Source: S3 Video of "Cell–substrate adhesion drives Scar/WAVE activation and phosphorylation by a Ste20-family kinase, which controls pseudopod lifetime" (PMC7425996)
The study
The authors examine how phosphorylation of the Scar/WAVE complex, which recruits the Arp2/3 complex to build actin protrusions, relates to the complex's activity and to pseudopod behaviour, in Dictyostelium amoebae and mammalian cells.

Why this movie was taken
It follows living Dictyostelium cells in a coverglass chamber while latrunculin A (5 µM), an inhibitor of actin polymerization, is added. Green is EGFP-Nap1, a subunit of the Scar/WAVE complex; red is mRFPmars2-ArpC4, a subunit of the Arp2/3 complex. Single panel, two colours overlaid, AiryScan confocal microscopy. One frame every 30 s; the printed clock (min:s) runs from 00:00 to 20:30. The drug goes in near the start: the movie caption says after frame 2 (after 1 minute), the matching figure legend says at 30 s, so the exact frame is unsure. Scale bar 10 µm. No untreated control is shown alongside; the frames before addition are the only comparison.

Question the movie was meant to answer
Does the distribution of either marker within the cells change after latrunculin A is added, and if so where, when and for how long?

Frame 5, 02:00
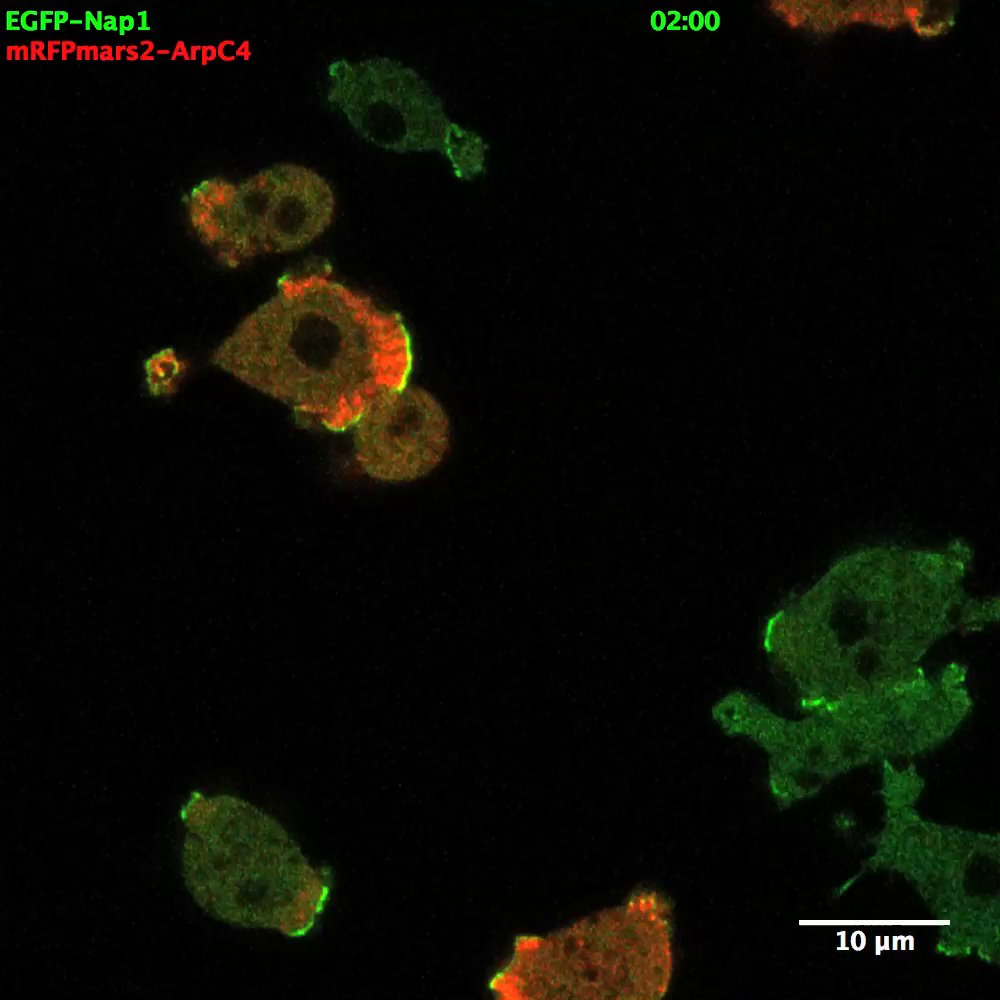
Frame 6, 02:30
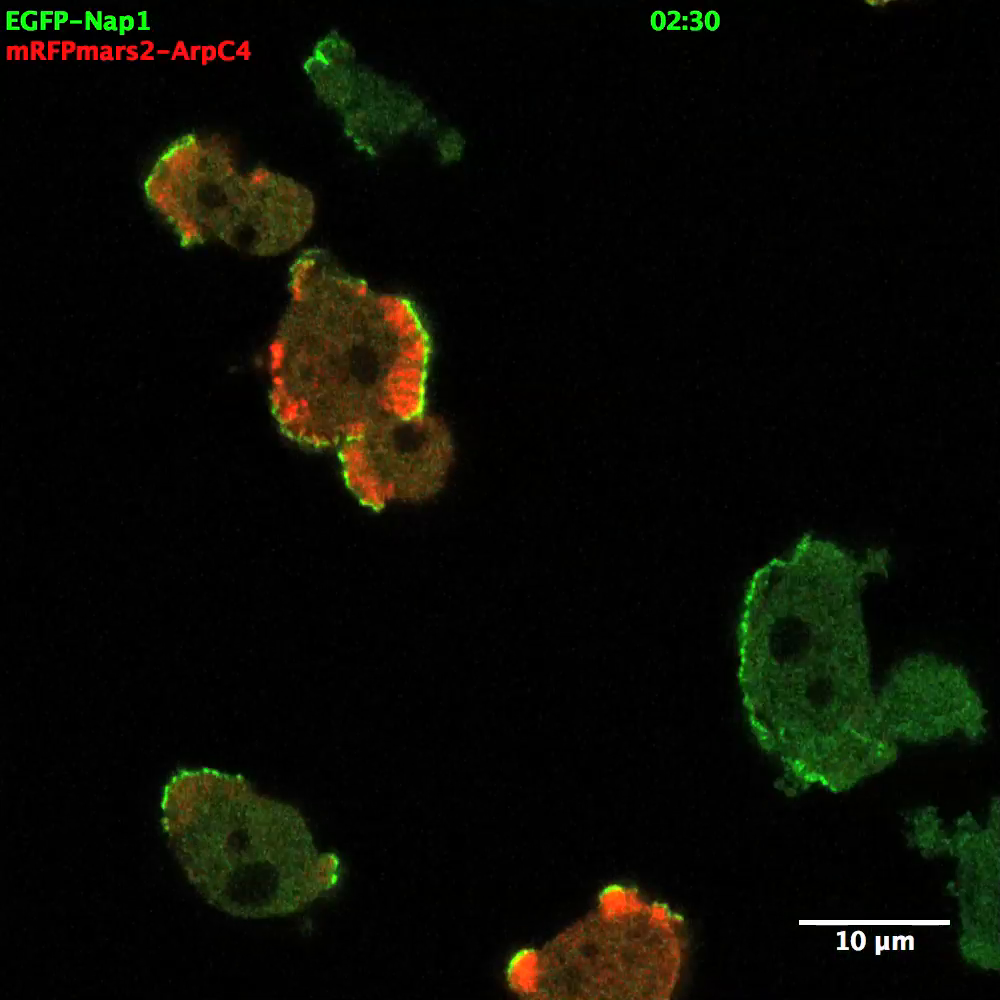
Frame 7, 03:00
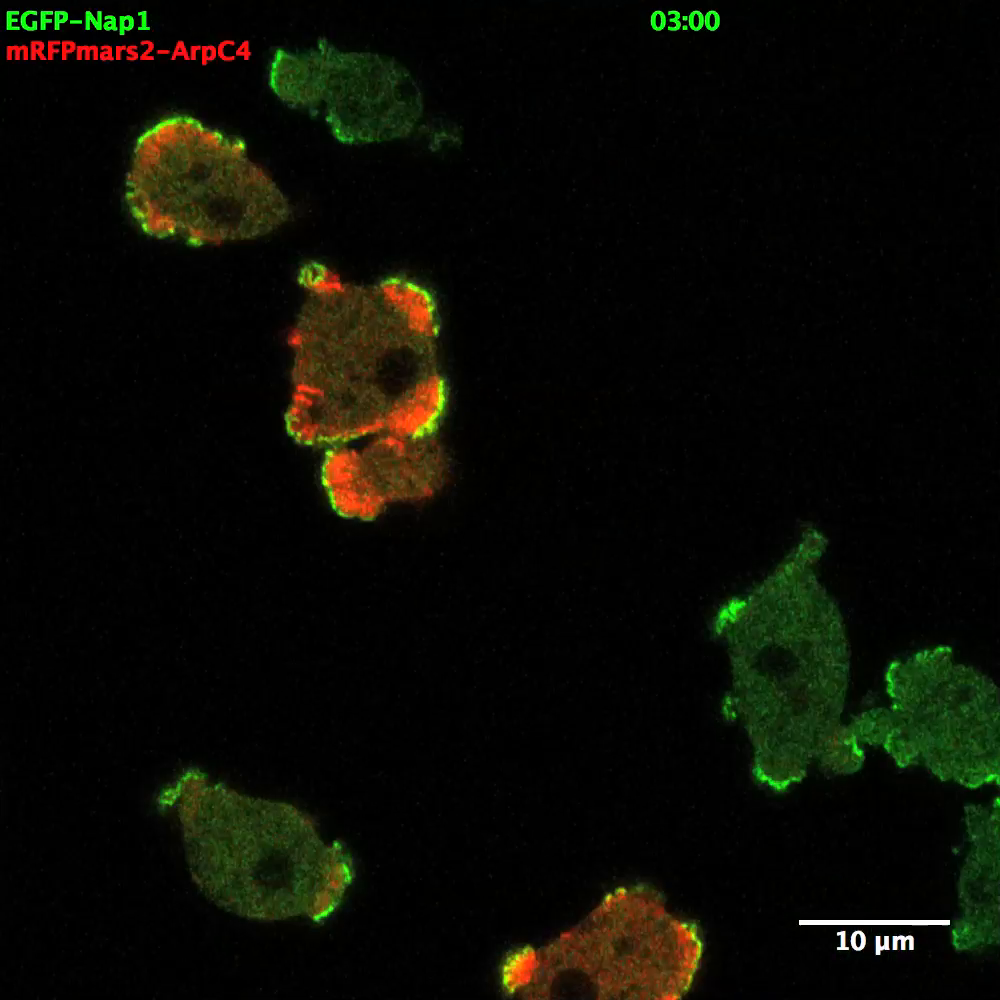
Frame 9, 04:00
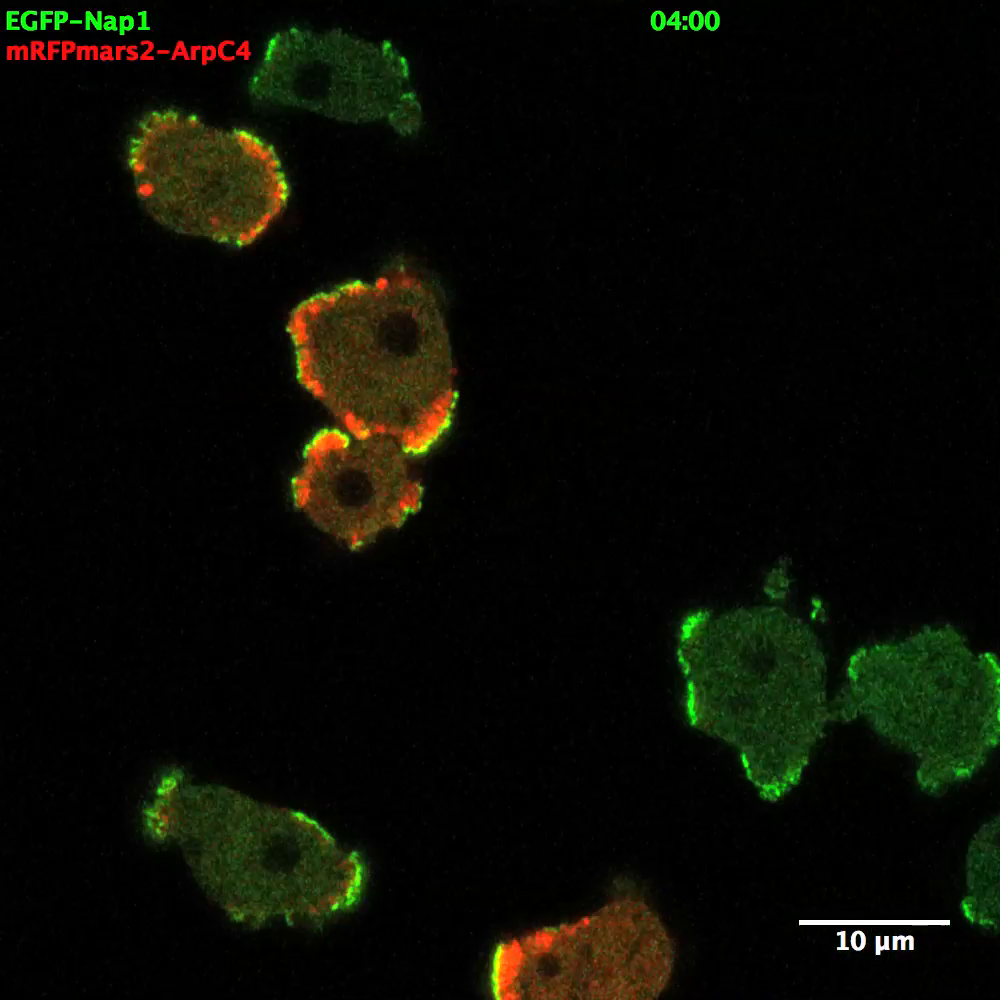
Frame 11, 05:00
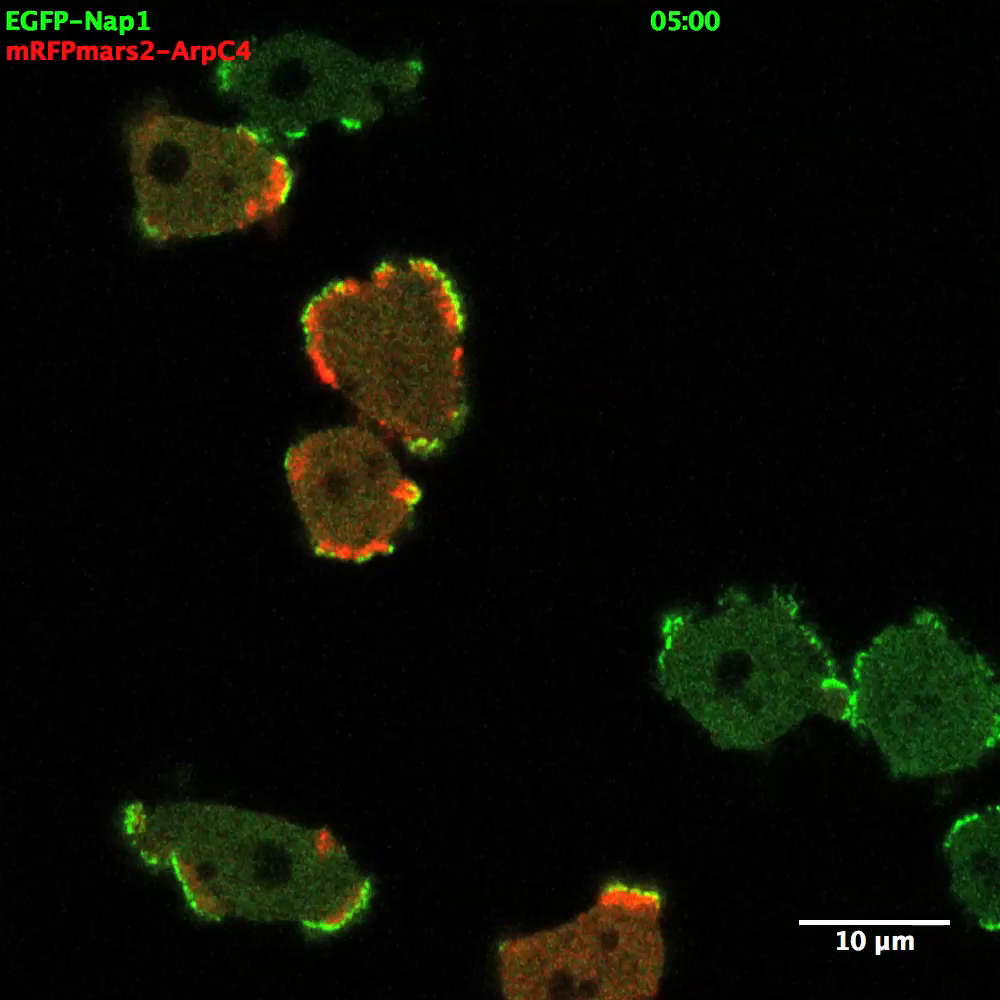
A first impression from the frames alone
Scar/WAVE and Arp2/3 edge recruitment rises within 1-1.5 min and stays high for about 18 min. Seen: bright Nap1 goes from 3-5% of outlines in frames 1-3 to about 27% at 03:30, then holds at about 14-27% to the end; ArpC4 edge coverage also rises (values from my notes). Known: latrunculin sequesters actin monomers, and actin assembly can help remove Scar/WAVE from membrane. Inference: the activator is recruited more or released less when actin assembly is impaired, so the output of the pathway normally restrains its own activator. The Nap1-rich cells share the change, so it does not depend on strong ArpC4 labelling.

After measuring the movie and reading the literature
Blocking actin makes its activator cover cell edges
Within about one to two minutes of adding an actin-blocking drug, all six cells or touching cell groups that could be followed carried more of the actin activator Scar/WAVE at their edges, and coverage across the field stayed raised for 18 minutes, as the authors themselves report.

Scar/WAVE sits at the membrane of advancing pseudopods and recruits Arp2/3 to build actin. Here EGFP-Nap1 reports Scar/WAVE and ArpC4 reports Arp2/3 while latrunculin A blocks actin assembly. The movie has no vehicle control and only two or three baseline frames, and nothing in it can test why the markers move.

What is seen: Nap1 at the edge rises. Scaled to each cell's own cytosol, bright outline goes from 3-4% in frames 1-3 to 9% at 02:00 and 18.5% at 03:30, then stays at 9-21%. All six objects that could be followed across addition rise in coverage, five of six by the edge/cytosol ratio. All 38 frames from 02:00 exceed the highest baseline frame. Durability in individuals is less well shown: three of six objects were followed to the end, all three stayed raised, one other fell back to 0-1% at 03:30-04:30, and only about half of late objects exceed the second-highest baseline object. ArpC4 rises later and less cleanly: edge ratio in four of four labelled objects, coverage clearly in two, on a fading signal. Two of two Nap1-rich objects rise as well.

What is inferred: that actin assembly normally removes its own activator. Work on neutrophil-like cells says this in print, and it is the likeliest mechanism, but my test did not support slower release. Bright patches in three treated objects lost their angular position about as fast as in untreated Scar-rescued cells (0.30-0.42 against 0.31-0.42 at 30 s). The test is coarse, as patch-free Scar-null cells score 0.21, so slower molecular release is not excluded. Greater arrival remains open, and the same group later called the mechanism unknown.

Other results against a strong reading: untreated ScarWT cells under agarose average 17% by the same metric (0% in Scar-null), so the treated level is not beyond the range of migrating cells in another preparation. Another Dictyostelium study found Scar lost at 5 uM latrunculin and kept at 1 uM. In favour of a real drug effect, Scar phosphorylation climbs by 5-10 minutes in Fig 2M and its raw blot, where focus plays no part.

The finding is the paper's own: its text reports concentrated and persistent Scar recruitment and Arp2/3 activation, citing this movie, and Fig 2L shows it. What I add is a time course and counts, so novelty is low.

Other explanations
1) Recovery from a low baseline, liquid addition, or changed focus or spreading, about 15%. For: only 2-3 baseline frames, largest frame-to-frame change at frames 1-3, smooth cells at 01:30, and untreated ScarWT under agarose averages 17%, range 5-39%. Against: 18 min duration, 6 of 6 followed objects, and blots that have no focus problem.
2) More arrival (for example more Rac activity) with or without slower release: about 25%; not separable here, and a check found no clear lengthening of patches.
3) Bleaching or display: about 2% for Nap1 (cytosol falls 12%, absolute cut agrees); may inflate ArpC4 ratios.
4) Different cells sampled over time: cannot explain the early rise (6 of 6 followed), may affect late levels, as only 3 of 6 were followed to the end.

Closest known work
Nearest: PMC7425996 (source, opened), same result from the same movie; left as new is only a time course and counts. PMC8700165 (opened, passages): same group, eGFP-Nap1 cells with latrunculin A, exaggerated Scar recruitment and Arp2/3 hyperactivation, mechanism called unknown. PMC8185649 (opened, passages): HL-60 cells with latrunculin; states the actin negative feedback; differs in cell type and 230-nm rings. PMC5154761 (opened, passage): Dictyostelium; SCAR kept at PIP3 patch edges at 1 uM latrunculin A but lost at 5 uM, cells spherical; this disagrees with persistence at a nominal 5 uM here. PMC3324580 (Millius 2012): not in the collection, not read.

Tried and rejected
First segmentation returned nothing, rewritten. Saturation, repeated frames and green bleaching rejected as causes. S5 is a comparison, not a control. First patch-lifetime test was confounded by rotation and took in a printed label in one object; repeated with rotation tolerance, label masking and shuffled and untreated comparisons, giving no clear difference. Red signal in Nap1-rich cells is too weak to use. Pooled p values set aside as pseudoreplicated.

